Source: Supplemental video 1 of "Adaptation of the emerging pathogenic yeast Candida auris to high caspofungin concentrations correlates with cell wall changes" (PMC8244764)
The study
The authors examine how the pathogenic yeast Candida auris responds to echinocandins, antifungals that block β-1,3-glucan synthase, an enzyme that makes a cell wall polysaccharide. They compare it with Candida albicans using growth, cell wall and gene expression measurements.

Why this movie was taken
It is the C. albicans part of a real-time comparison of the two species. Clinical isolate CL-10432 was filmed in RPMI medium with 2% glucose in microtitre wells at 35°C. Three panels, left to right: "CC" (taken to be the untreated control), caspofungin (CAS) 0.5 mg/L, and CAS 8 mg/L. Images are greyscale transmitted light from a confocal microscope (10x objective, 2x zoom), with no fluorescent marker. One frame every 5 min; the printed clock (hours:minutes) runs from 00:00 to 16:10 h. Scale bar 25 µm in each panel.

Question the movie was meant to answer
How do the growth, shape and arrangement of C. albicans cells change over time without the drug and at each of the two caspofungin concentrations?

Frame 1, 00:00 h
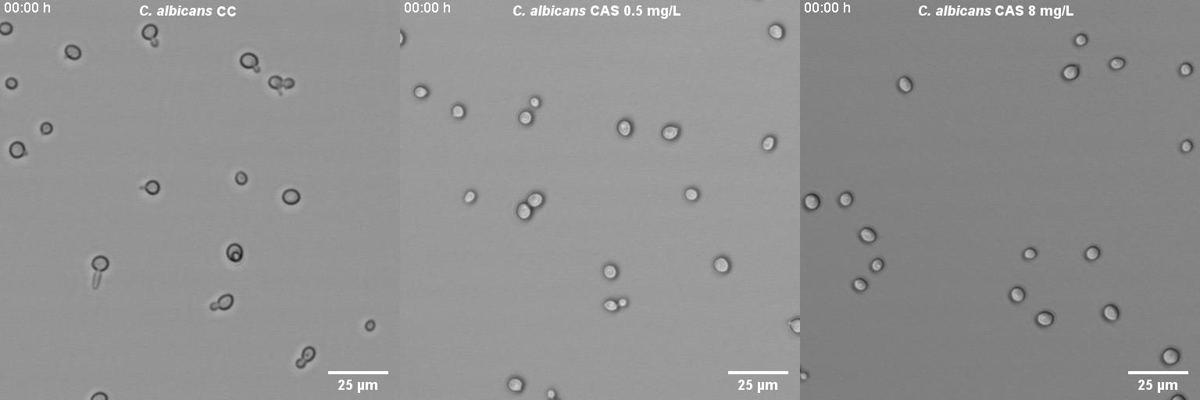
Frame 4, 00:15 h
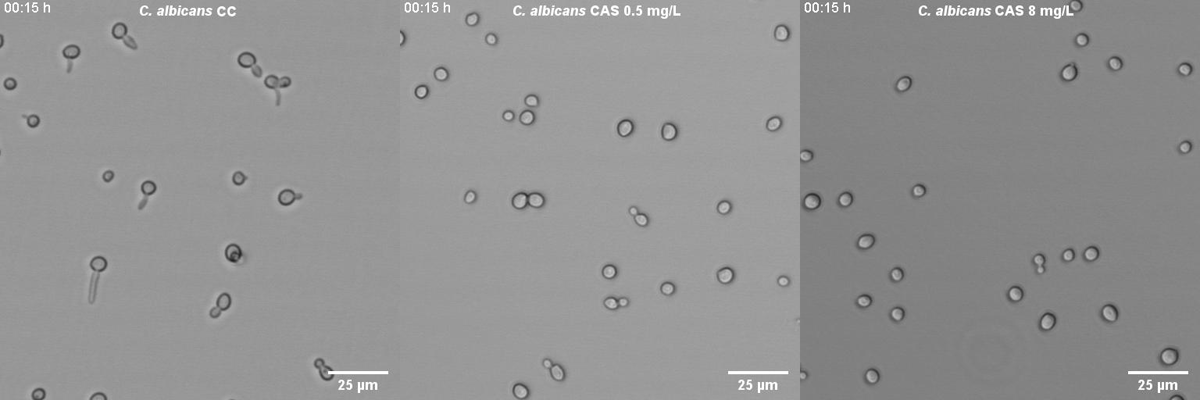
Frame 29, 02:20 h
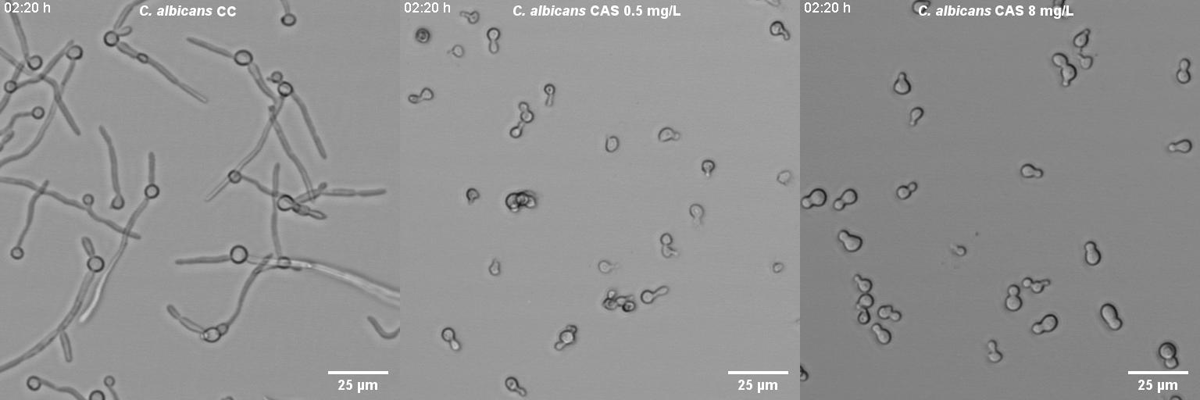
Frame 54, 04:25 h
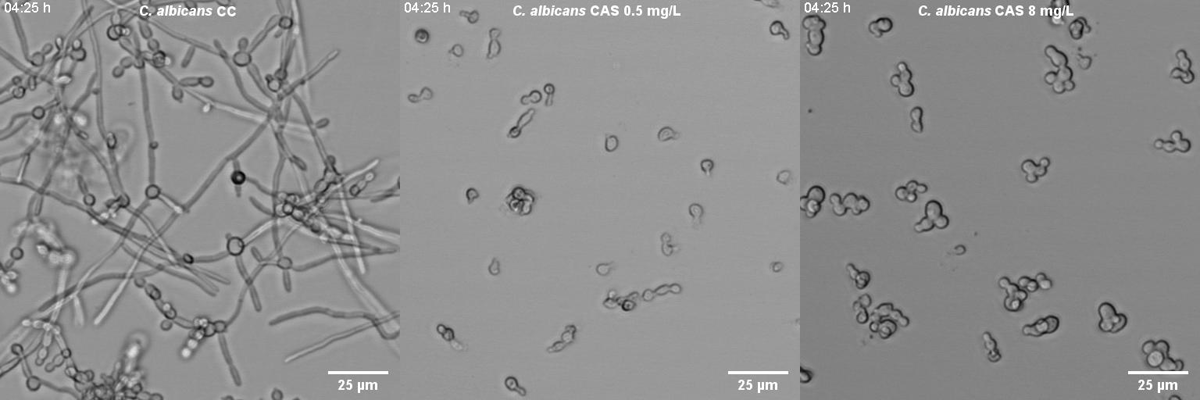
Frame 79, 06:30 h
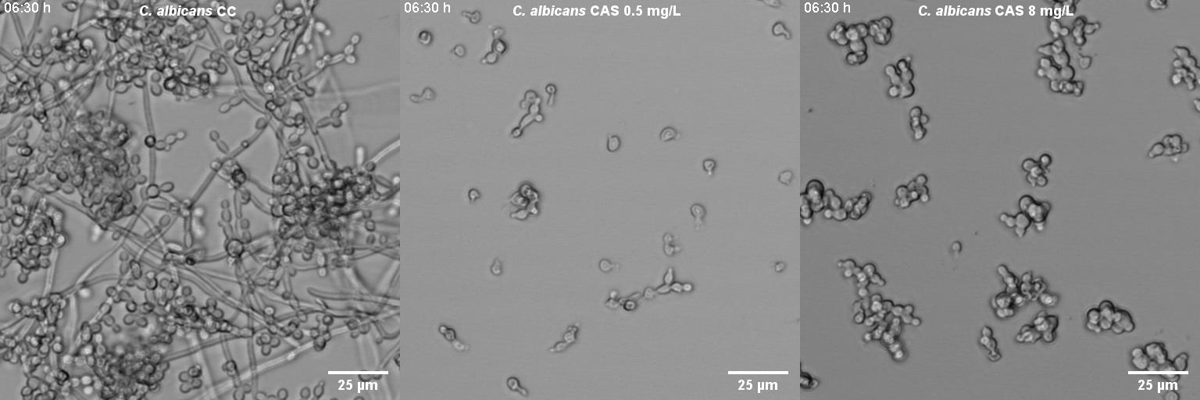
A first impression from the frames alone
Survival under caspofungin tracks when and how a cell restarts growth: early narrow sprouts become ghosts, delayed broad buds persist. Seen: at 0.5 mg/L many cells put out short projections in the first hour or so and then turn into pale ghosts. At 8 mg/L most cells stay unbudded until after about 01:00, then nearly all form broad buds and keep their contrast. One 0.5 mg/L founder near the top of the field, still a single round cell at 01:20 and budded only by about 02:45, also became a surviving lineage. Established: echinocandin lysis occurs where new wall is made. Inference: strong inhibition may hold cells in a pause long enough for wall salvage, while partial inhibition lets them build a fatal glucan-poor tip. This would make the inverted dose response a timing effect within single cells, not only a matter of chitin content. Rivals are different setup times, different starting cell states and few founders.

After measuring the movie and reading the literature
Surviving yeast buds outlive collapsed mothers under caspofungin
Candida albicans buds later in high than in intermediate caspofungin, but this movie cannot show that waiting saves a cell; at the intermediate dose the three founders whose lineages kept growing past 6.5 hours all did so from a bud whose mother cell had collapsed.

Caspofungin blocks synthesis of a main wall polymer, yet this C. albicans isolate grows better at 8 than at 0.5 mg/L. The first reader proposed a timing cause: at 0.5 mg/L cells sprout early and narrowly and burst; at 8 mg/L they pause, bud broadly and live. The tests that would settle this, an imposed pause, a viability dye and replicate wells, cannot be run on this movie.

The delay is real between these two wells: median first protrusion at frame 9.5 (n=12) and 17 (n=18), p=0.027. Panels were very probably imaged in one cycle, but drug-addition times are unknown. The shape difference is weak: necks 7.3 and 8.3 px, p=0.20.

Within one dose the evidence is mixed. For the first reader: the two 0.5 mg/L lineages still growing at the end both began as late budders, 2 of 5 against 0 of 12 early ones (p=0.074). I had first counted an early tube-former as a survivor; it grows past frame 80 but then stalls. Against: 7 of 9 late or never-budding founders at 0.5 mg/L also failed, one after a broad pear-shaped outgrowth, and at 8 mg/L both ghosts were late budders while five early sprouters did not ghost. Delay is thus not sufficient; whether it helps cannot be told from these numbers.

The cited survivor shows something else. Its founder body collapses between frames 34 and 35 while the attached bud persists, re-buds near frame 52 and makes the lineage. All three single-founder lineages growing past frame 80 went this way. Two mothers faded; the third shrank between frames 49 and 50 and darkened. The new compartment outlasting the mother is the opposite of a fatal tip in these three founders. It is the exception: 14 of 17 counted budding founders left no lasting lineage. At 8 mg/L some mothers look collapsed and others stay intact; I did not count them.

That a septum isolates the bud is inference. The paper shows these fields at 0, 3 and 6 h and mentions exploded cells; I found no bud timing or mother/bud fates in what I read. It reports more chitin at 8 mg/L, though stained clusters at 0.5 mg/L are bright too. The nearest work opened is septated Aspergillus compartments regrowing beside lysed ones, with salvage septa known in C. albicans. What remains new is small: bud outliving mother in three yeast founders of one well.

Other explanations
1. First reader's timing model (a pause allows salvage). For: between-dose shift; both end-growing lineages late (2/5 vs 0/12, p=0.074). Against: 3/5 late budders and all 4 never-budders fail; 8 mg/L ghosts are late. The 'fatal tip' part is contradicted in 3 founders, where the new compartment outlasted the mother. Not excluded, about 30%.

2. Different start state or setup order. For: control cells already have germ tubes at frame 1; drug-addition times unknown; one well per dose. Against: early background fluctuations correlate 0.83-0.98 across all panels, so imaging was very probably in one cycle. About 15% for the onset shift.

3. Focus artefact. Against: contrast or size changes within one frame while neighbours do not. Under 5%.

4. Settling: cells arrive in frames 1-16, so some have unseen history. Real for several tracks. It affects onset scoring.

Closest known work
Nearest: PMC12884456 (opened, passages). Live imaging with caspofungin: A. fumigatus compartments lyse and growth resumes from neighbouring septated compartments, while unseptated germlings do not recover; C. albicans hyphae lyse and revert to budding. Same: one compartment outlives its lysed neighbour. Left as new: C. albicans yeast founders, where the bud outlasts the mother, 3 founders in one well.

PMC2271054 (opened, passages): C. albicans salvage septum and chitin restore division and viability. Differs: pretreated cells and chs mutants; no mother/bud tracking in the passages.

PMC8706178 (opened, passages): fission yeast; sublethal doses lyse cells, lethal caspofungin mostly static. Closest to 'higher dose holds cells, lower dose lyses'.

PMC5872308 (opened, passages): review; A. fumigatus paradoxical growth after days of inhibition, regrowth from septa.

PMC12140413 (opened, passages): C. tropicalis clusters with dead cells among survivors.

PMC12450983 (opened, passages): C. albicans paradoxical growth, stress pathways and aneuploidy; no single-cell timing there.

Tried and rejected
Corrected on re-check: (650,296) had been counted as a surviving early sprouter; area over time shows that it stalls after about frame 100, which moves the timing comparison towards the first reader (p=0.19 to 0.074). I therefore changed the verdict from 'not supported' to 'cannot tell'.

Automated ghost detection (35% contrast drop) missed slow fading and failed on merging cells; automated onset was unreliable for rotating cells. A base-width measure was replaced by an axis-profile neck. Fixed ROIs were used only for cells that stayed in place; frame-to-frame change did not separate growing from static objects and was dropped, since static ghosts score similarly. The area measure was checked on two ghosts, which stay flat at 287-316 after frame 70. The first segmentation run printed numbers and then failed on saving.

